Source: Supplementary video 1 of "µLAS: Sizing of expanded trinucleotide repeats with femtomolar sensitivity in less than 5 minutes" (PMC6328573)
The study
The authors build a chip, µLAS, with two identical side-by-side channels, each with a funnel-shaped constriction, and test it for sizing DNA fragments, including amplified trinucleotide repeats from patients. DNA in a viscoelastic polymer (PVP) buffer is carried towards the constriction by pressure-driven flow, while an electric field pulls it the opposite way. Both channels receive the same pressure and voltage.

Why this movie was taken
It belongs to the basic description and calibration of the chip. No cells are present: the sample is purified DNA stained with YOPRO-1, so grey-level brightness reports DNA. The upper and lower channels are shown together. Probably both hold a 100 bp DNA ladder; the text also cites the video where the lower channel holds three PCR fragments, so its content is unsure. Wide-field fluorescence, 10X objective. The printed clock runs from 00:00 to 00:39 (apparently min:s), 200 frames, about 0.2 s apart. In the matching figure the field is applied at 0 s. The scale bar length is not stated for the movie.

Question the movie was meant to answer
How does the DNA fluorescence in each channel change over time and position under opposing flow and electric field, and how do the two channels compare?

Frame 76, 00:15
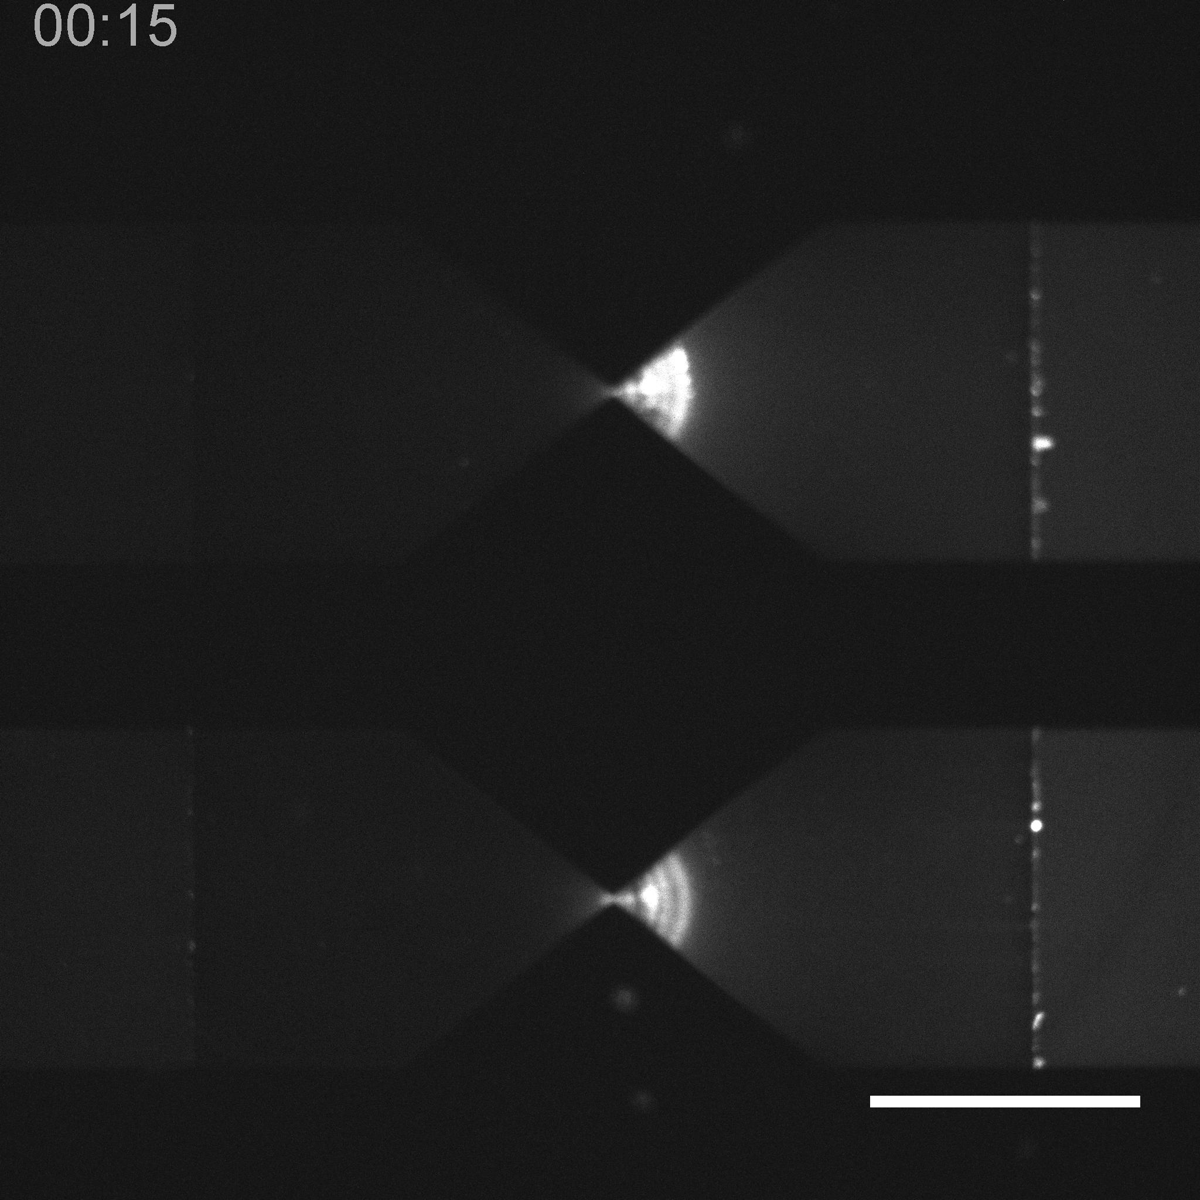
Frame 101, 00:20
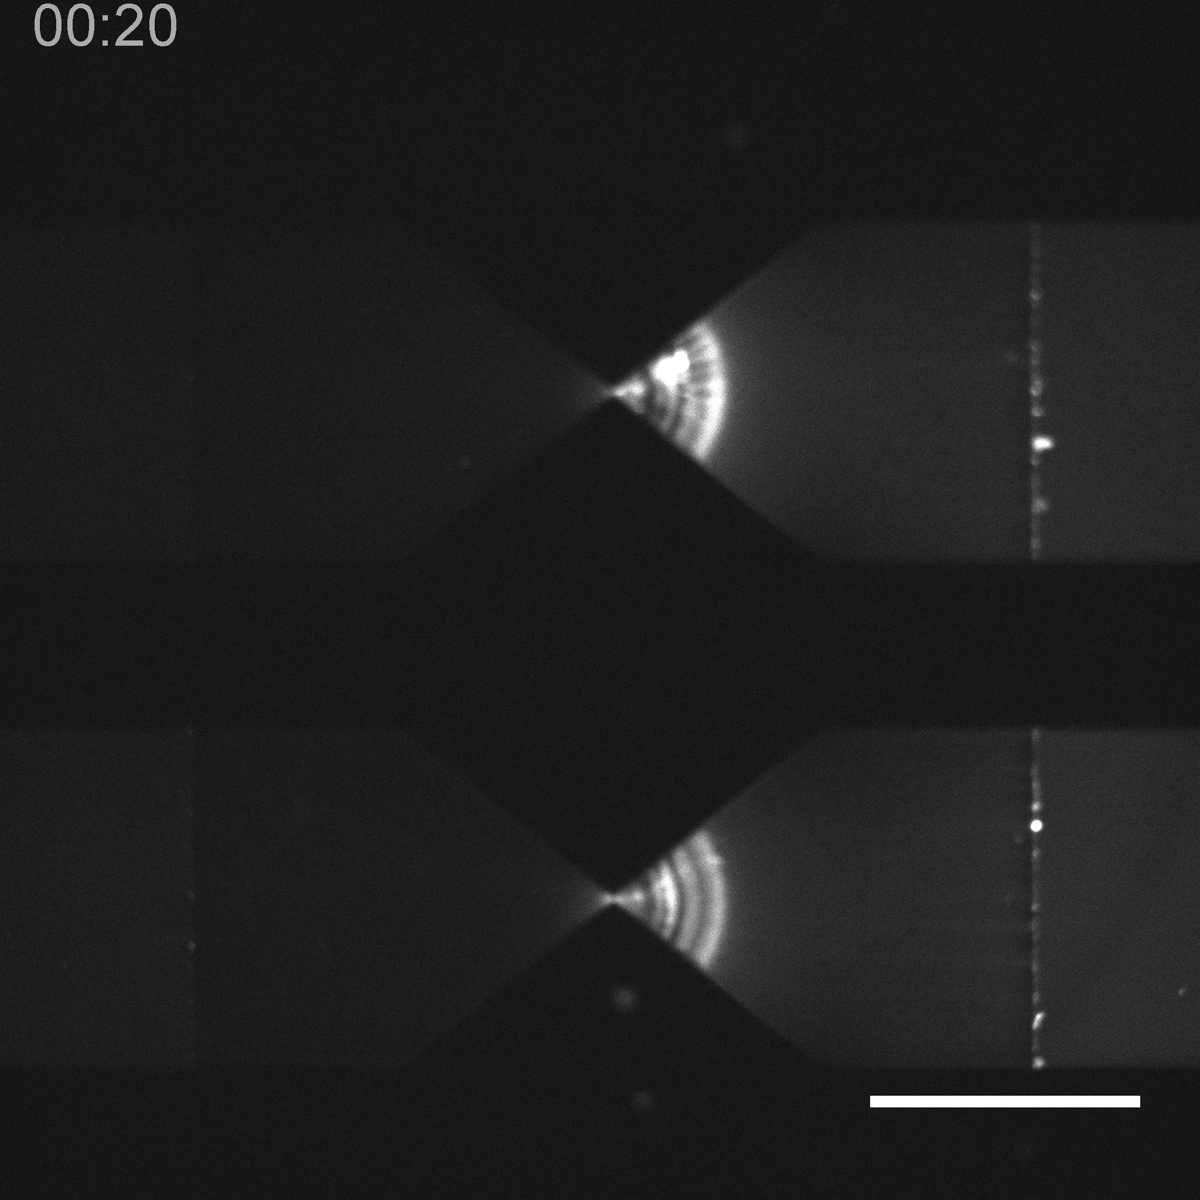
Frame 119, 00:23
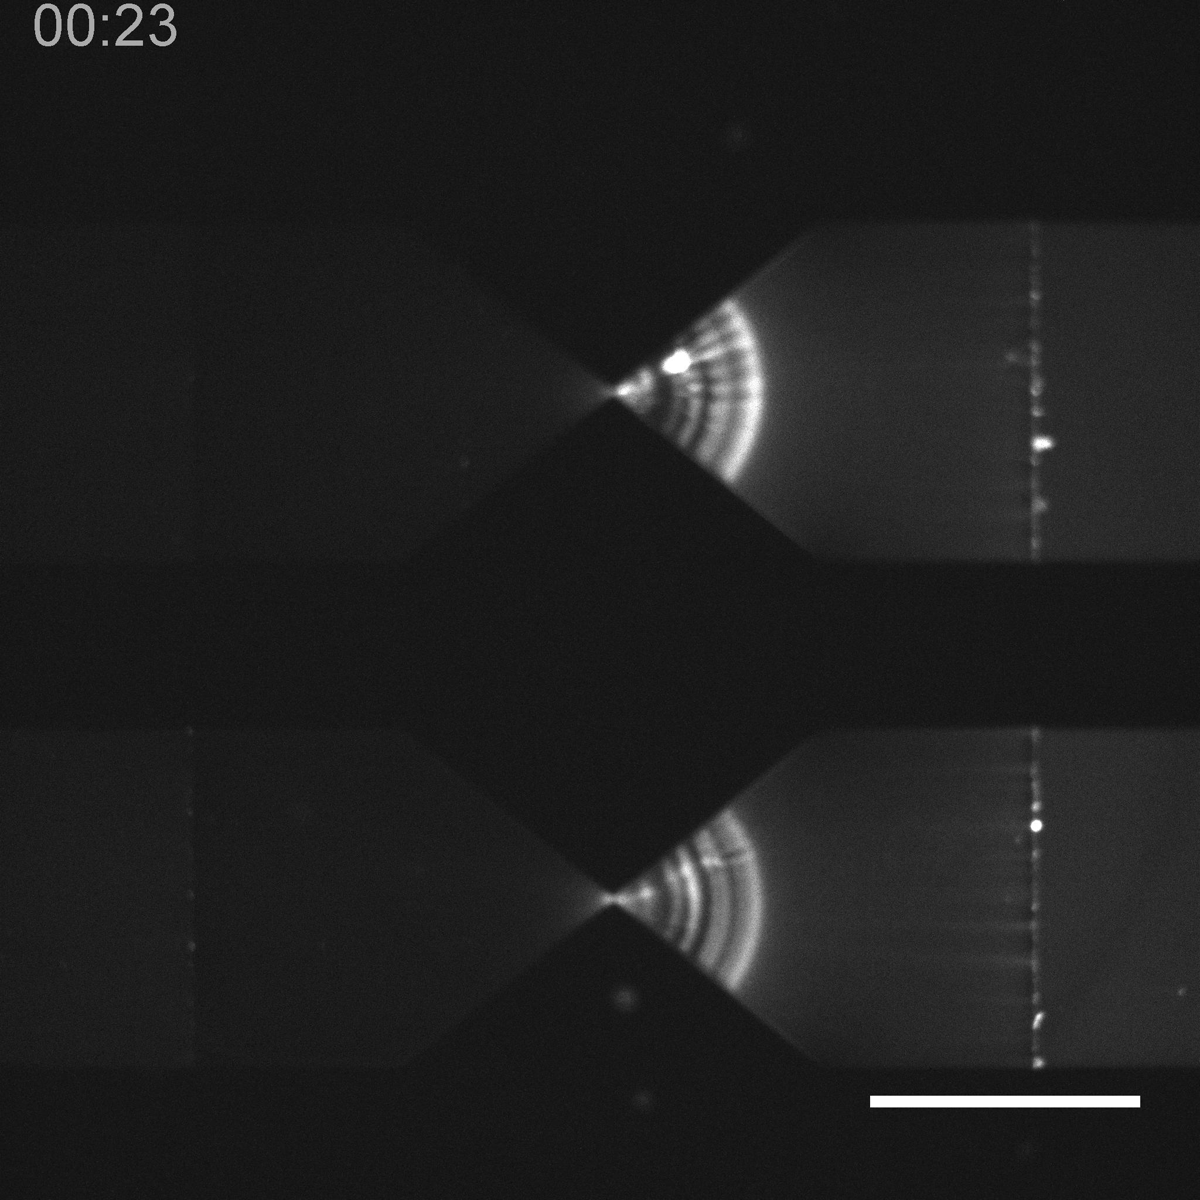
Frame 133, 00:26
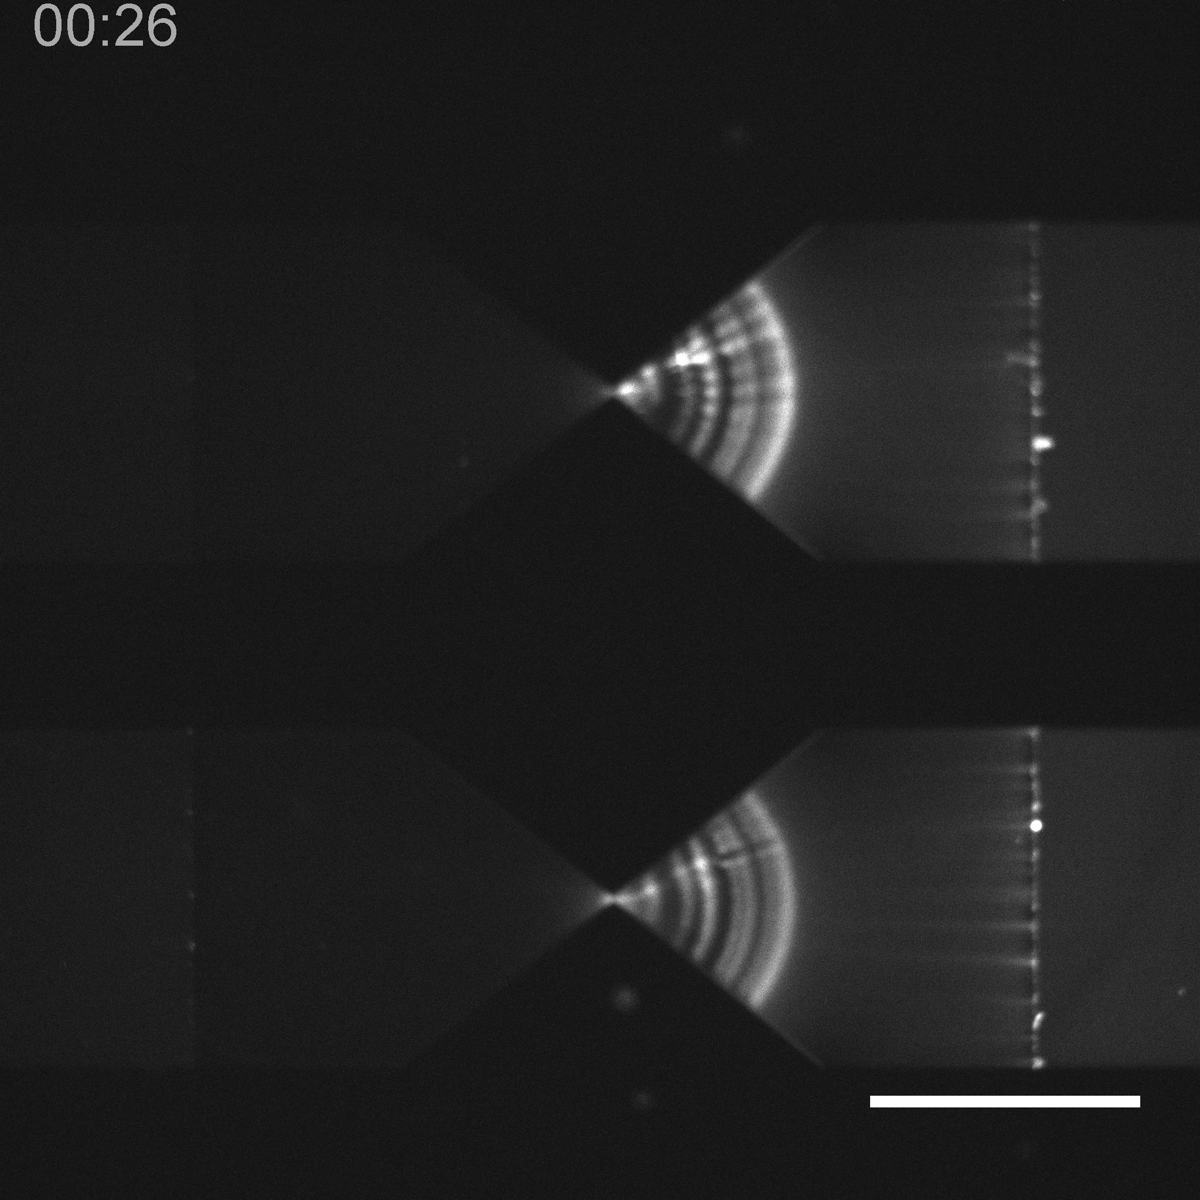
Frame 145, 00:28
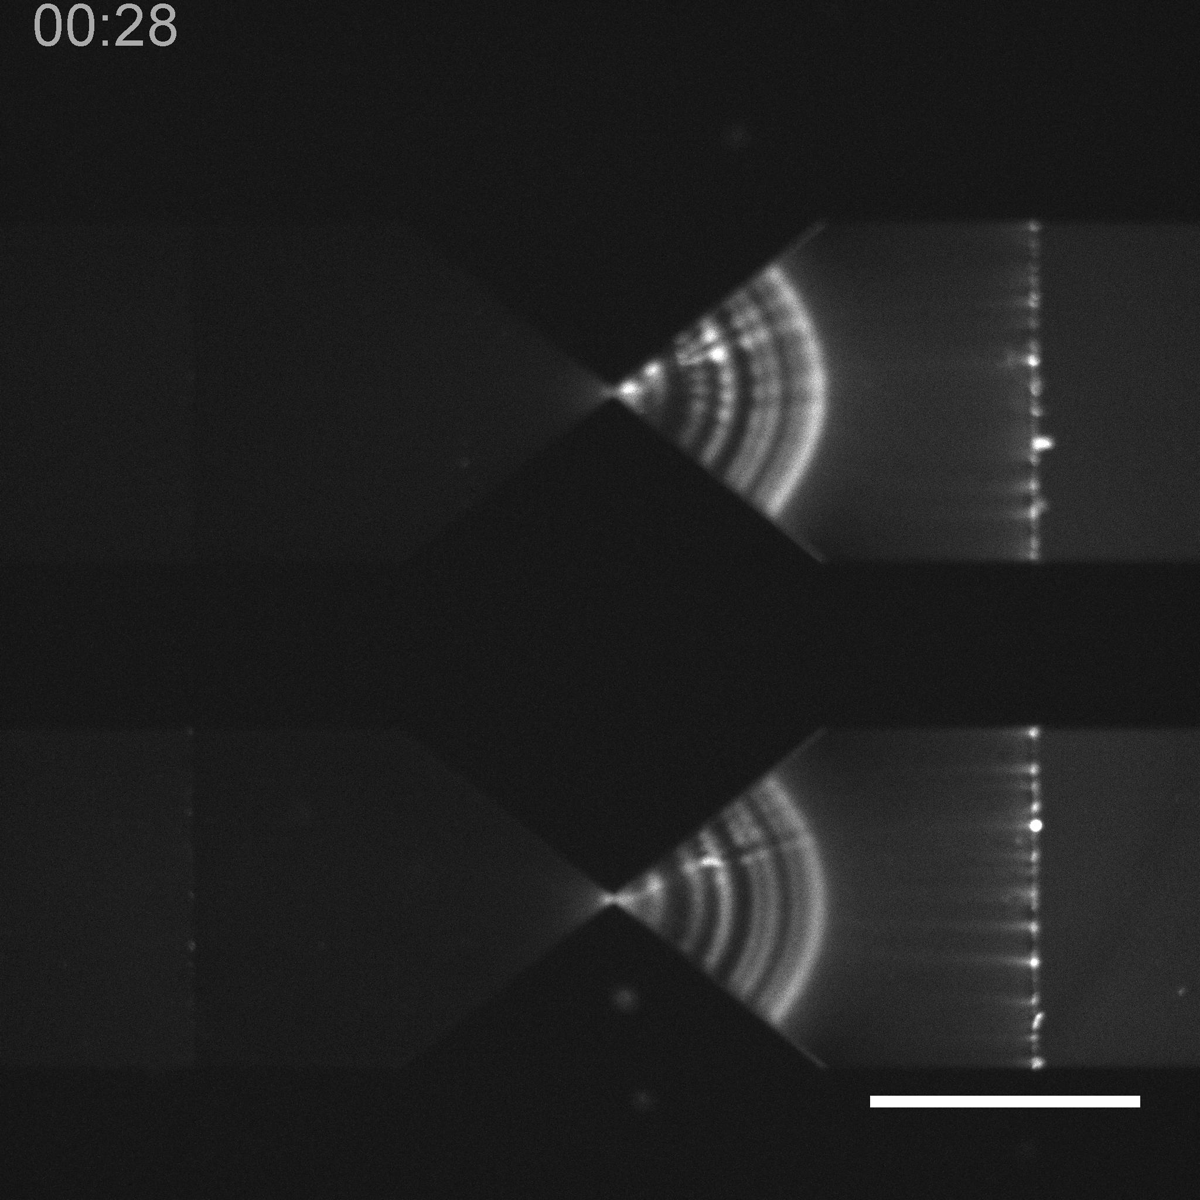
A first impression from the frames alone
The DNA front accelerates upstream, with its distance from the throat roughly doubling every 9-11 s. Seen: rough readings from the sheets show the front's distance from the throat doubling between about frames 76 and 120, 101 and 150, and 133 and 189, level in both channels. Growth is therefore close to exponential and slows only slightly late on. Established: in a straight-walled planar funnel with fixed pressure and voltage, mean flow and field both fall roughly as 1/distance, so simple outward drift should slow with distance, and relaxation to a fixed balance point should also slow. Inference: acceleration argues against slow migration toward fixed points, at least inside the funnel. It favours a drive that changes during the run (for example a voltage ramp), or feedback such as DNA or ions altering the local field. The background only says the field is applied at 0 s, so the cause is unexplained. If the drive is ramped, the run works as a scan in which each size crosses the funnel in turn.

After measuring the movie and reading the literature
DNA bands still moving in "stabilised" run
In both channels of this one movie the outermost DNA band speeds up as it moves away from the narrow point while the smallest tracked bands do not, which suggests, but does not prove, that the driving conditions were still changing during a run whose matching figure is called stabilised.

The cause of this motion could not be tested. There is no voltage or pressure log, no second movie and no run known to be at constant settings. What follows separates what is seen from what is inferred.

Seen: under opposing flow and field, the outermost DNA front moves away from the throat ever faster in 2 of 2 channels of the one movie. It goes from 66 to 385 px between frames 75 and 195, its speed rising from about 5-6 to over 20 px/s, with the channels 1.2 px apart on average. Doubling takes 8.2 to 11.0 s. Inside the funnel the curve is closer to quadratic than exponential, and square-root and relaxation curves fail.

Also seen, and against a general claim: of 5 band sizes tracked, only 3 accelerate. The 500 bp band keeps about 6.5 px/s to frame 190 and then slows. The 400 bp band slows from about 4-5 to about 3 px/s. A bright spot near the throat does not move.

Inferred: a model with constant settings, built on the supplement's flow formula, settles within seconds and always slows on approach. The front does the opposite. Printed stills at stated 6 bar and 100 V show 3 of 3 comparable arcs in place at 20 and 40 s. DNA far upstream keeps concentrating while nearby silicon stays dark. I therefore favour a balance of flow and field that was still changing, about 60%. Voltage, pressure and slow electrical drift cannot be told apart. The slowing of the small bands argues against a simple steady ramp and leaves slow settling at constant settings as a live rival, about 18%, especially if drift is much slower than my model assumes. Feedback from accumulated DNA is less likely, since the brighter channel moves no differently.

The source paper cites the movie but, in the parts read, reports no motion. Its Fig. 1C is captioned as taken after the bands had "stabilized". Six of 6 positions in Fig. 1D lie within about 1 px rms of movie peaks near frame 160 after one scale factor. A stricter test with 4 usable bands gives frames 155-161. The same dots and specks are visible. At that moment every tracked ring was moving. The comparison between channels survives, because both are read at once. The absolute positions may not be steady ones.

Position depending on field is already implied by the opened source paper. Left as new are the size-dependent trajectories and the mismatch with "stabilized". This is mainly a caution about a calibration image. Original micrographs in the supplement and the group's earlier papers could not be opened.

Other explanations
(a) Constant settings, slow approach to fixed positions, with larger DNA slower (Fig. S5 caption states slower concentration kinetics for large DNA). For: 400 bp slowing, late 500 bp slowing, steady inner spot, downstream light flat after frame 80. Against: front accelerates inside the funnel; model predicts slowing. About 18%.

(b) Slow drift at nominally fixed settings (electrodes, buffer conductivity, supply or pressure lag). Acts on both channels; not separable from a ramp by pixels. Part of the 60% reading; about a quarter of it.

(c) Feedback of accumulated DNA or ions on the local field. For: strong build-up in funnel and at the step. Against: upper front is 1.3-1.4x brighter but positions agree to 1.2 px; Fig. 1B bands brighten without moving. About 12%.

(d) Geometry: outside the funnel the walls are parallel, so the outer bands should shift more per unit drive. Probably explains part of the late acceleration (after frame 147) but not that inside the funnel.

(e) Artefact (spliced frames, stage drift, wrong band). Smooth frame differences and a fixed step line argue against. The front before about frame 69 is saturated and unresolved in the upper channel. About 2%.

Remaining probability: none of these.

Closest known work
Nearest paper opened: PMC6328573, the source. Same: device, ladder and probably recording; states size-dependent positions, empirically chosen pressure and voltage; gives different positions at 82 and 100 V, 6 bar (500 bp about 200 against 312 um, Figs 2B and 1D), though these may differ in chip and ladder and Fig. 1D may be non-steady. Left as new: the frame-by-frame motion, its dependence on size, and that the 'stabilized' image matches a moment when every tracked ring was moving.

Ranchon et al. 2016 Lab Chip (ref. 8): abstract only, quoted in the supplement; describes funnel stalling and enrichment. Full text and ref. 27 not opened and may contain this behaviour. Ten searches (one source-paper hit repeated) gave no other paper on changing drive in such a funnel. PMC8069235 seen as title and abstract only; electroosmotic flow in a constriction, no DNA bands.

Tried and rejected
Wrong midline in a check, corrected in a check. Pure exponential inside the funnel rejected for quadratic. My earlier wording that no DNA had stopped is withdrawn: an inner spot is stationary. My earlier 'constant speed for 400-500 bp' is narrowed: 400 bp slows and 500 bp slows in the last window. Single-frame figure match widened to frames 155-161. The tracker failed for the 1000 bp band and for 1500 bp in a check (the 1500 bp front comes), lost upper 800 bp after frame 175, and gave match values of 7 px where it jumped bands (frames 149-152 and upper 173); not used as evidence. Glare as the source of upstream brightening rejected by silicon. Absolute scale uncertain: Fig. 1C bar and Fig. 1D positions disagree on funnel length.

